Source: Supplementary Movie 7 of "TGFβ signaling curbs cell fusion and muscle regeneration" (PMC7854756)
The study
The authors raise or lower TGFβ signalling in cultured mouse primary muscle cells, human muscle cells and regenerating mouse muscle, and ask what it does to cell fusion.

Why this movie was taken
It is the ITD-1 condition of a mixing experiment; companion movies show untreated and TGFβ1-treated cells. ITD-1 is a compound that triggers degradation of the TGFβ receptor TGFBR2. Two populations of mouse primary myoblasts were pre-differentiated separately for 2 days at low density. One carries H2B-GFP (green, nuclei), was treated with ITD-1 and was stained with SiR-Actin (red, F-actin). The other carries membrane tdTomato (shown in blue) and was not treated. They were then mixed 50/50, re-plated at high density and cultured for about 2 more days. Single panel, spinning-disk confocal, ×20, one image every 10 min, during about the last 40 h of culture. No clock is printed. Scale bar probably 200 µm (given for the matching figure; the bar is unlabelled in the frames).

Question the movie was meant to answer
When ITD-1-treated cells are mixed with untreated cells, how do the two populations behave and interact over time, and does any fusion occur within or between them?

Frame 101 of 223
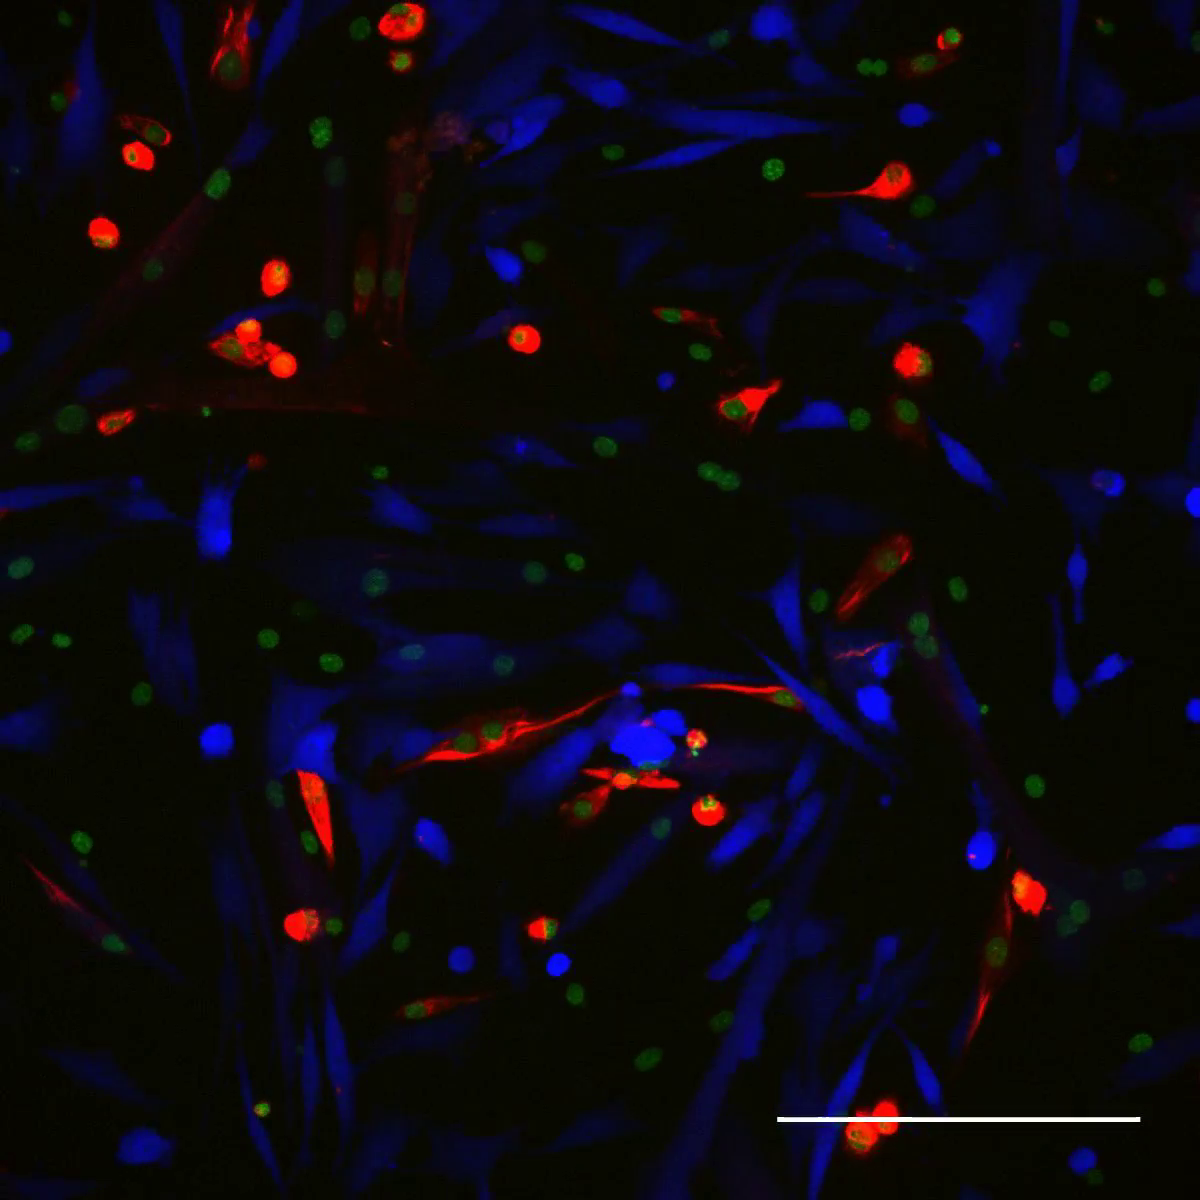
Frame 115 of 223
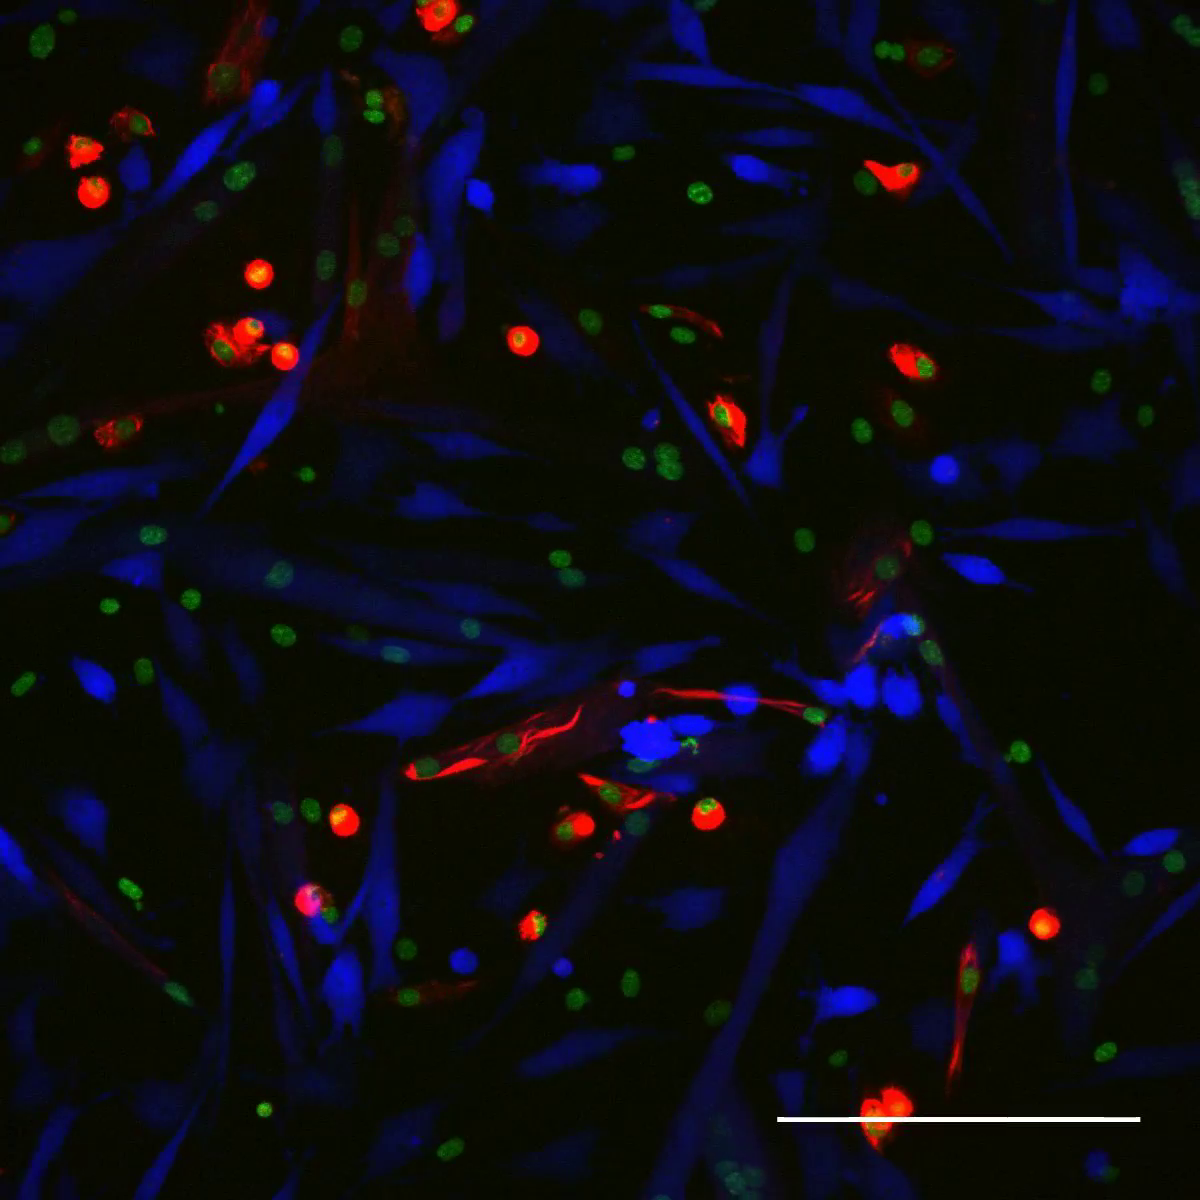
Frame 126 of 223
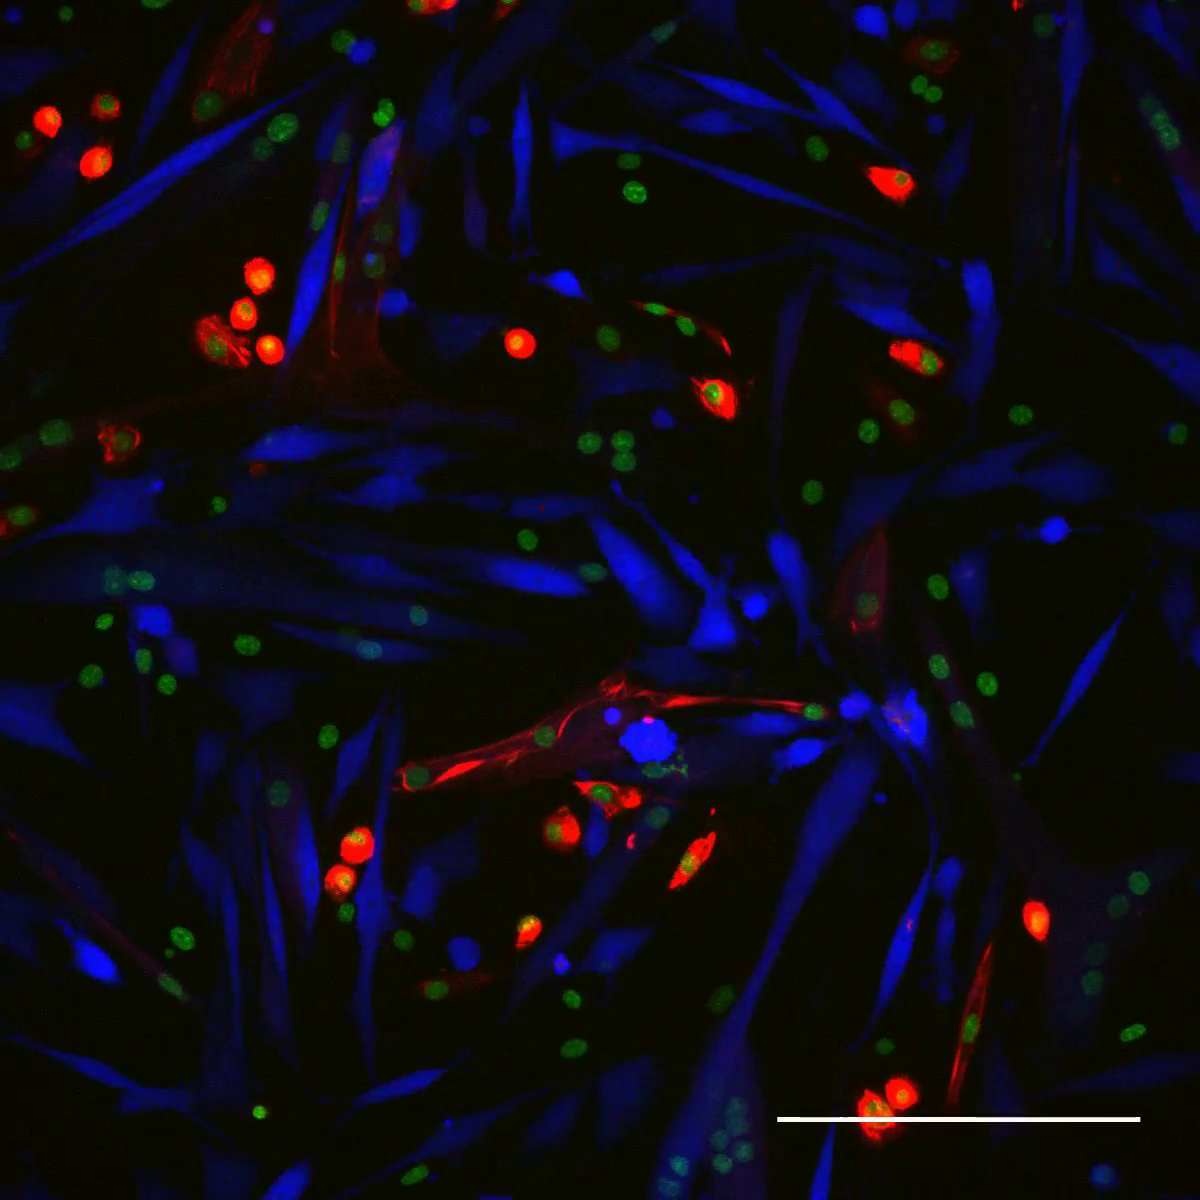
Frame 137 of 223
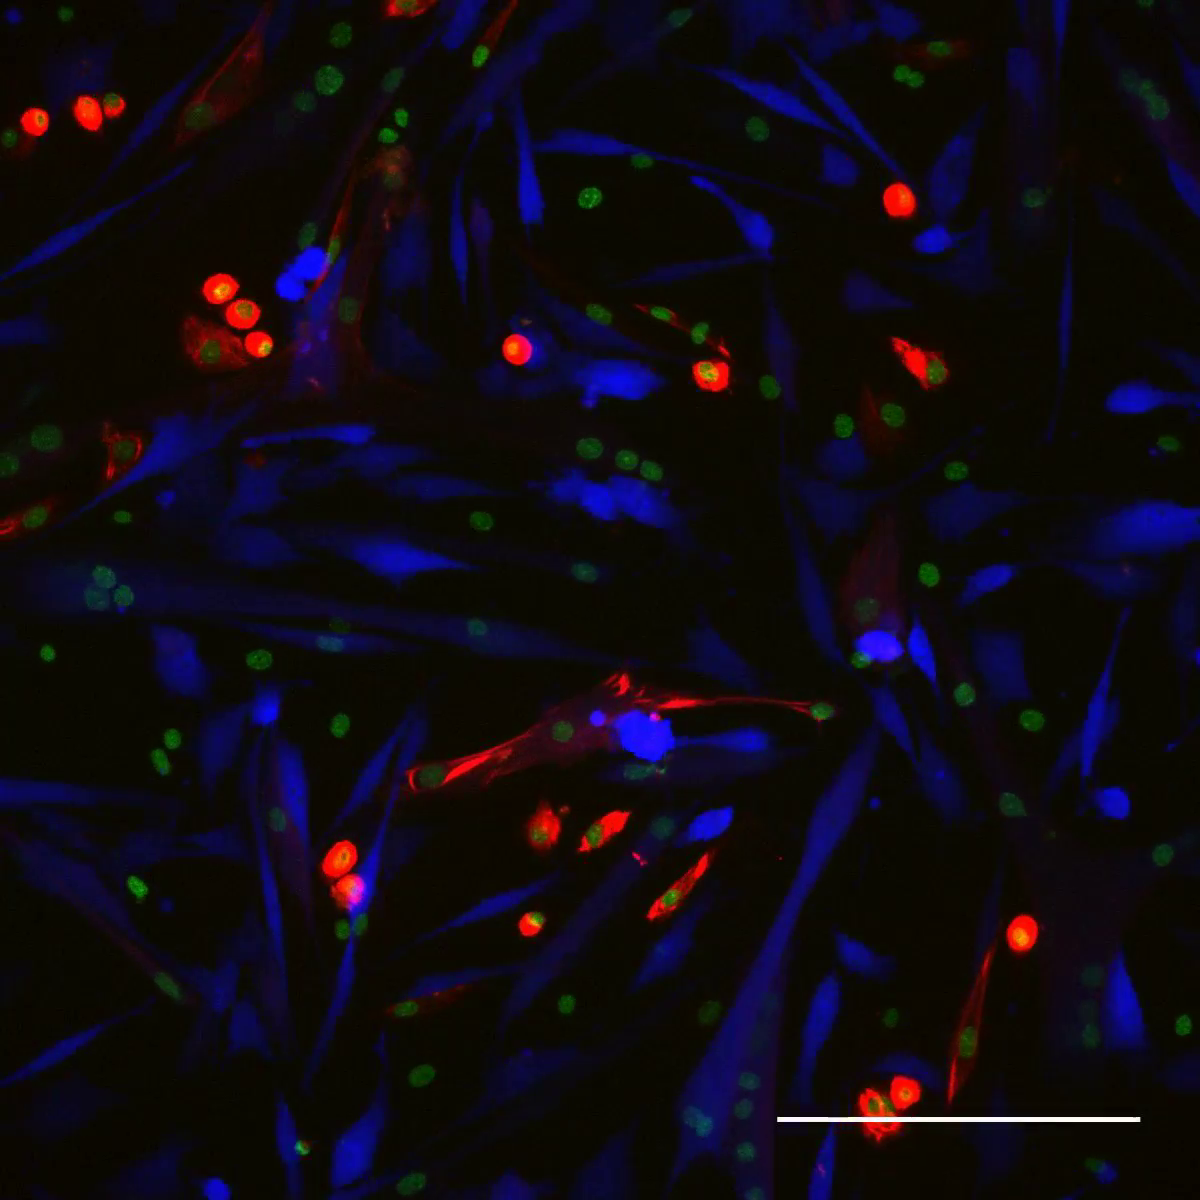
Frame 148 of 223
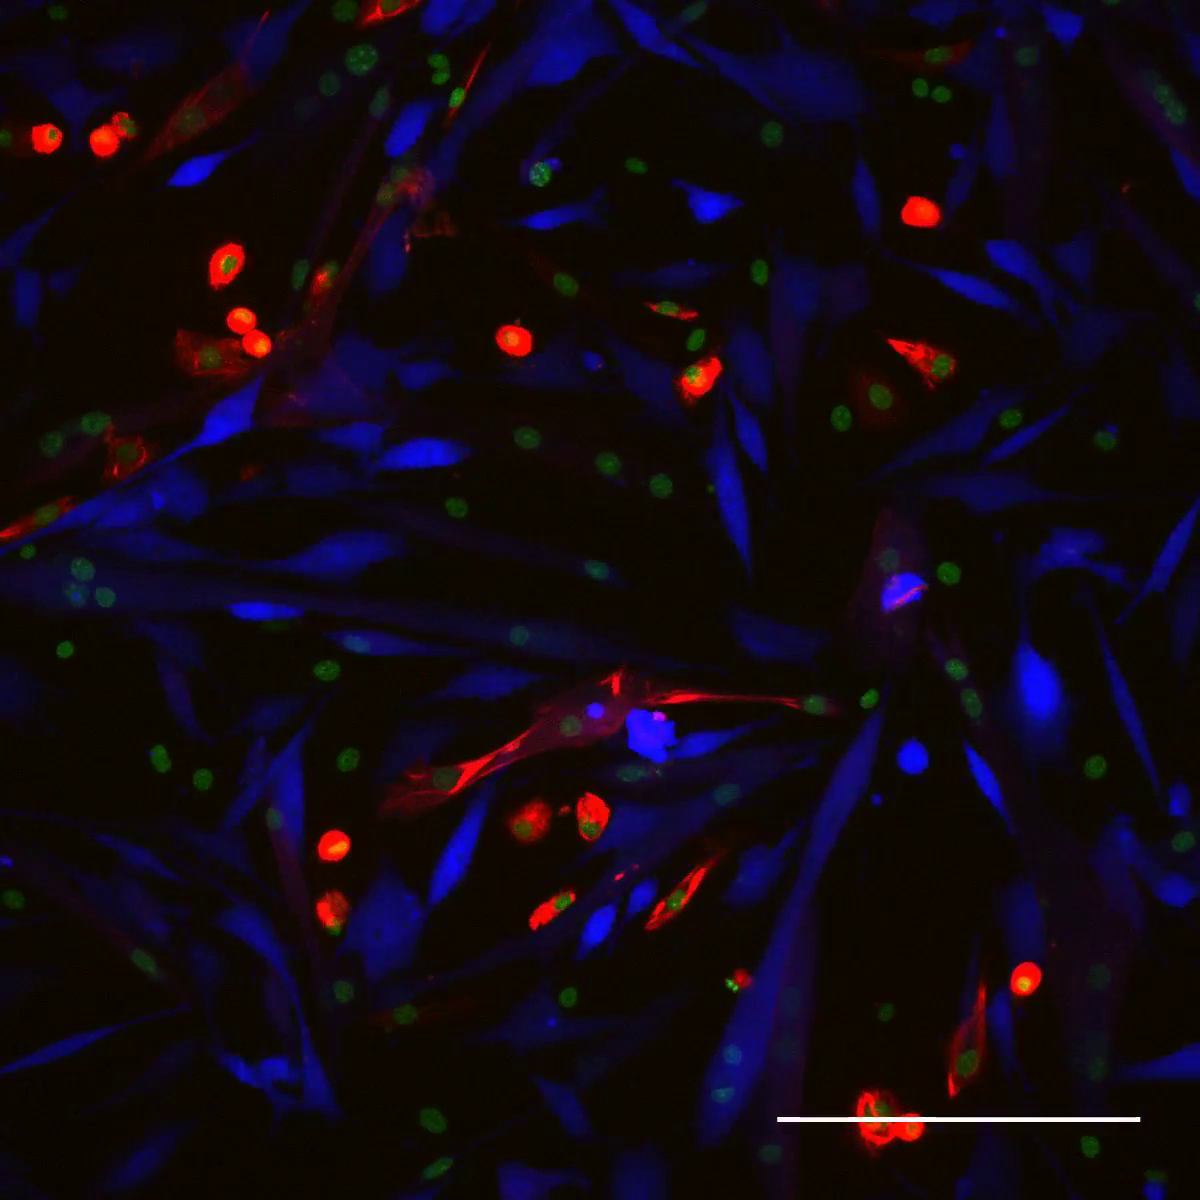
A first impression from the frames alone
Actin-stained material may be passed between several cells for about 20 h. A SiR-Actin streak appears beside the weakly stained treated cell and the right tube (96-115). SiR-Actin specks then lie in or on a tdTomato cell at nearly the same site (121-140). They become a bundle across that cell while it rides on the treated cell (146-159). Part stays behind as a diffuse patch when the cell leaves with a speck (165-172). The patch holds at the tube junction for about 6-7 h (172-210), then collapses onto the tip of a different bright tdTomato cell (216-223). The notes treat these as separate events. Read as one object, they suggest shed or bitten-off treated-cell cortex being picked up, dropped and picked up again by untreated cells. If so, part of the double labelling here is material transfer rather than fusion. Continuity between sampled frames is my inference.

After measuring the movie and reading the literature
A muscle-cell scrap dropped, then picked up again
In one movie, a single scrap of material stained for the cell skeleton was left behind by one untreated muscle cell, lay for about 8 hours, and was then gathered up by another, and it can probably be followed for about 21 hours in all, but where it came from and whether it ever goes inside a cell cannot be told.

Two tests went against a strong form of this finding, and one decisive test cannot be run. If a single sheet were merely folding, its total red should stay constant, yet only 2 of 8 large one-frame switches kept it within 20%. Nor does contact with tdTomato cells consistently predict the compact form: the pooled association (44 of 50 compact frames, 24 of 66 spread) reverses or vanishes within time windows. Without a z-stack, inside, on and under a cell cannot be separated.

What is seen is narrower and firm. In this movie, one SiR-Actin object lies across a rounded tdTomato cell at frames 141-157. At 167 that cell leaves with a small red speck and a patch of 1139 px stays behind. The patch remains, with no clear nucleus of its own at 168-206, for 47 intervals, nearly 8 h. At 215 it collapses onto the tip of a different tdTomato cell and lies over it to the end. Area falls from 1388 to 631 px, while total red changes by 11-16% by three measurements. That is one release and one pick-up, two cells, one object. Focus and stage position were steady.

The longer history is probable, not proven. Something red is present in each frame from 96, and at 86-92 beside the right tube, so the first reader's starting point is wrong. Large losses of signal at 119-120, 129-130 and 134-135, a 43 px step, and overlaps at 119-125 and 136-140 leave room for more than one structure.

A shed or left-behind scrap of cell material fits best. A small unlabelled cell and a dye-binding debris film remain possible. No donor was seen being bitten, so trogocytosis is untested, as is what folds the scrap. Movie 5, untreated, has one tdTomato cell with a streak at its edge, without a hand-off; Movie 6 showed none in sampled frames. No link to ITD-1 is claimed.

The paper scores tubes positive for both labels, and GFP nuclei in tdTomato tubes, as fusion. Supplementary Fig. 7b and reviewer Figure Rev 4 show no such scrap, and the passages read do not discuss one. The object here touches a rounded cell rather than a counted tube, so the paper's conclusion is not tested. Myoblast uptake of dead cells is already known. What remains new is one time-lapse example of drop and re-pick-up, useful as a caution. A z-stack with a genetic actin label and a lysosome marker would decide.

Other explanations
Not mutually exclusive; rough odds.
1) Small live cell with neither label (0.15). For: its shape changes do not consistently follow tdTomato contact, feathery edge, possible faint disc at 212-214. Against: no clear nuclear void at 168-206.
2) More than one actin structure joined by eye, before 141 in particular (0.25). For: losses of 37-45% at 119->120, 129->130 and 134->135, 43 px step, overlaps. Against: something red is present at each intervening frame. It does not touch the late events.
3) Dye-binding debris or matrix film (0.15). For: long life, orange debris in Movie 5. Against: green in the patch little above its ring (12-14 v 8-11 at 168-184).
4) Focus, drift or display artefact: rejected.
5) Part of an intact treated cell beneath: unlikely for 167-214, no nucleus of its own seen, but one plane cannot fully exclude it.
6) Actin focus made by the tdTomato cell: rejected for 167-214, when the material exists apart from that cell.

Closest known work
Nearest opened: PMC10684882 (passages): C2C12 muscle cells, undifferentiated and differentiated, engulf dead cells. Same: muscle cells take hold of foreign cell material. Differs: thymocyte bait, flow cytometry and still pictures. Left as new: one time-lapse case of material left by one myogenic cell and later gathered by another.
PMC12897927 (passages): myoblasts choosing between efferocytosis and fusion; no drop and re-pick-up in the passages read.
PMC7956485 (passages): trogocytosis review, citing membrane-fragment exchange between human myoblasts and T cells; immune partner.
PMC4371622 (opened, only reference-list hits): trogocytosis among blood tumours; cites 'serial trogocytosis' (Alegre 2010, not opened).
PMC7617726 and PMC13030966 (search listing only): migrasomes taken up by recipient cells; dye moving between cells without its organelle.
No matching muscle time-lapse turned up in the searches made.

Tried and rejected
Focus or drift. Start at 96 by the weakly stained cell: the object is already beside the right tube at 86-92. My earlier claim that it folds when handled by tdTomato cells: not consistently supported within time windows, withdrawn as a rule. My earlier claim of conserved red as general: withdrawn, 2 of 8 switches. Automatic count of red objects without green nuclei (34, 42, 18 in three movies): includes nucleated cells and tubes, not used. Fixed-circle intensity: contaminated at 104-111, and its control region fell on unsuitable background. Long-term intensity trend: background rises. Upper-left red object: a nucleated cell; red ball near 430,1030: a compact GFP-positive body.

